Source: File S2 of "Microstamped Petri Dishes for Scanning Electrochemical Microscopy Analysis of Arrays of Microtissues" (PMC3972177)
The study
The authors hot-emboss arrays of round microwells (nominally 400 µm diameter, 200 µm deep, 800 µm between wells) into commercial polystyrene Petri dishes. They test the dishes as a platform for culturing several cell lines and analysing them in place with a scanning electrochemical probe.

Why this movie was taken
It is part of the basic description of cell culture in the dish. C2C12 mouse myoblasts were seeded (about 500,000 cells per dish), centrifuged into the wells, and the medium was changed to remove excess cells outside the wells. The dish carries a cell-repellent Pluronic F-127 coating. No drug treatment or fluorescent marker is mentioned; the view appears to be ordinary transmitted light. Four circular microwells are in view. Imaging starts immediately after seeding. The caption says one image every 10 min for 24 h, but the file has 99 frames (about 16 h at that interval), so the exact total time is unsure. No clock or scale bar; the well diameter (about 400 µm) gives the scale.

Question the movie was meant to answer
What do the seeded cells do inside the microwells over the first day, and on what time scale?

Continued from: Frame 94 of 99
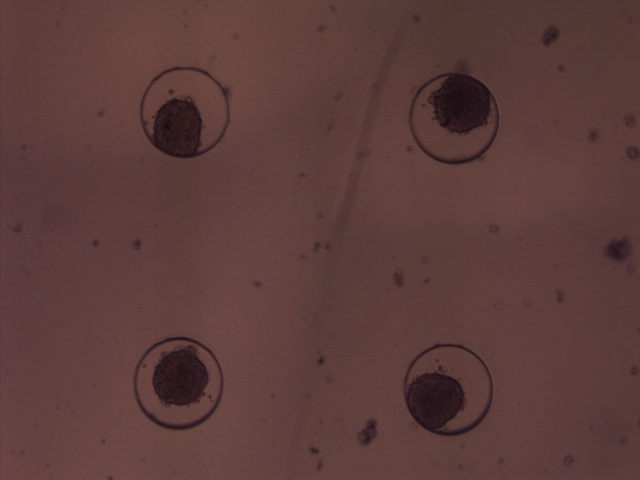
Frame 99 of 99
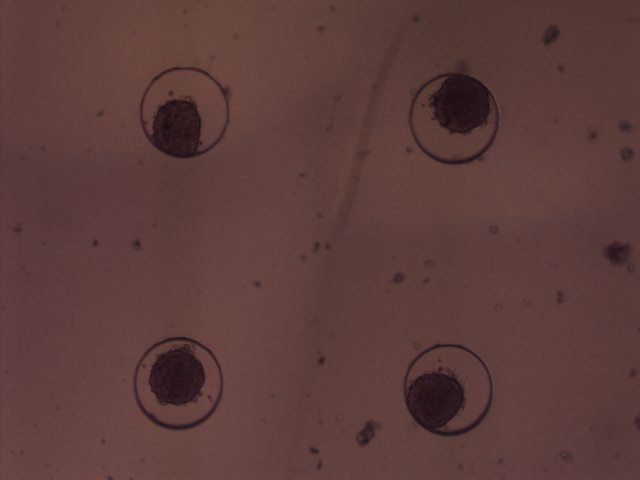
The myoblasts end the movie as four compact aggregates, and their widths change by no more than a few µm over these last 50 min or so. Three average about 250 µm across. The upper left one, still pressed against the wall, is bullet-shaped, about 215 µm wide and 260 µm long, so wall contact still limits its rounding. Layers that filled 400 µm wells have thus contracted quickly in the first hours and then consolidated slowly. Cortical tension is probably near balance with packed-cell resistance, although earlier pauses proved temporary.

The lower left mass drifts left by about 15 µm without changing width, and the round cells on its upper and lower right rim travel with it, while dark specks on the well floor stay in place. It therefore has little floor grip, and its rim cells, though never drawn in, are attached. In the upper right mass the angular shoulder recedes into a rim of round beads, so the late arrivals are probably only partly incorporated.

Between the wells, cells remain unspread, as expected where the Pluronic coating denies adhesion and cells hold mainly to one another. Viability and internal structure cannot be judged here.

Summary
C2C12 myoblasts packed into repellent microwells bind one another and contract into spheroid-like masses. In frame 1 they fill each 400 µm well. Cell-free gaps open within 10-20 min, and by about 70 min (frame 8) the layers average 310-330 µm across. By 4 h (frame 25) they are dense bodies about 250-290 µm wide. Width then stays nearly flat for about 4 h, shrinks slowly again between about 9 and 13 h, and settles. By about 16 h (frame 99) three masses average near 250 µm, and one, pressed against its wall, is about 215 by 260 µm; all cover roughly 35-40% of the starting projected area. The masses start to pass clearly less light only after the fastest shrinkage (frames 15-24) and go on darkening to the end, so packing or thickening probably outlasts the change in outline.

The likely mechanism is cadherin adhesion transmitting actomyosin tension, resisted by packed cells and remaining wall contact; the movie shows the shape changes but no molecules. C2C12 cells do carry N- and M-cadherin (PMC4728358). Cells between the wells stay round and drift, and some groups tighten, consistent with weak surface grip on the Pluronic coating and stronger cell-cell binding. Times assume 10 min per frame.

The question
The seeded cells aggregate: every well forms one main compact mass instead of a spread layer. The movie answers this clearly for all four wells. Frames 1-3 show withdrawal from the wall beginning within 20 min, frames 8-25 complete about 75-90% of the final narrowing by about 4 h, and later frames show a pause, a smaller second contraction and slow consolidation until about 16 h.

The time scale is answered only partly. Absolute times depend on the stated interval, the file may not cover the full day, and slow compaction makes an end point hard to define. Height, viability, cell number and internal structure are not visible, so "spheroid" describes the outline only.

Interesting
1. Contraction starts within 10 min, then slows, while darkening comes later. In mammary epithelial lines an aggregation phase followed by compaction took 12 h or more, with actin needed early (PMC6361217); these cells, centrifuged into contact first, are faster. Existing adhesion and contractile proteins may drive the fast phase, and junction strengthening the slow one. The phases are clear; the mechanism is a guess. Test with blebbistatin, calcium chelation, cadherin blocking and cycloheximide, measuring width and height.

2. Late arrivals differ in fate. The cluster that slips over the upper right rim by frame 37 comes into focus beside its mass only by about frame 53, then stays distinct for hours and seems partly incorporated at the end. A clump falling into the lower left well and a dark body in the upper left well (in the gap from frame 33, docking by about frame 63) merge into the outline within about an hour of touching. Cluster size, viability or the state of the mass surface may decide. Confidence is low with three cases. Add labelled, viability-checked clusters at set times.

3. The lower left mass slides and rocks, turning one way and then back by up to about 15-20 degrees, and carries its rim cells with it. Round cells persist on every rim without being drawn in, so they are attached but not absorbed; only specks and an occasional cell on the floor stay put. The rim cells may be weakly adhesive, dying or dividing. Their persistence is clear, their identity unknown. Test with live/dead, phospho-histone H3 and cadherin staining, plus tracking of labelled cells.

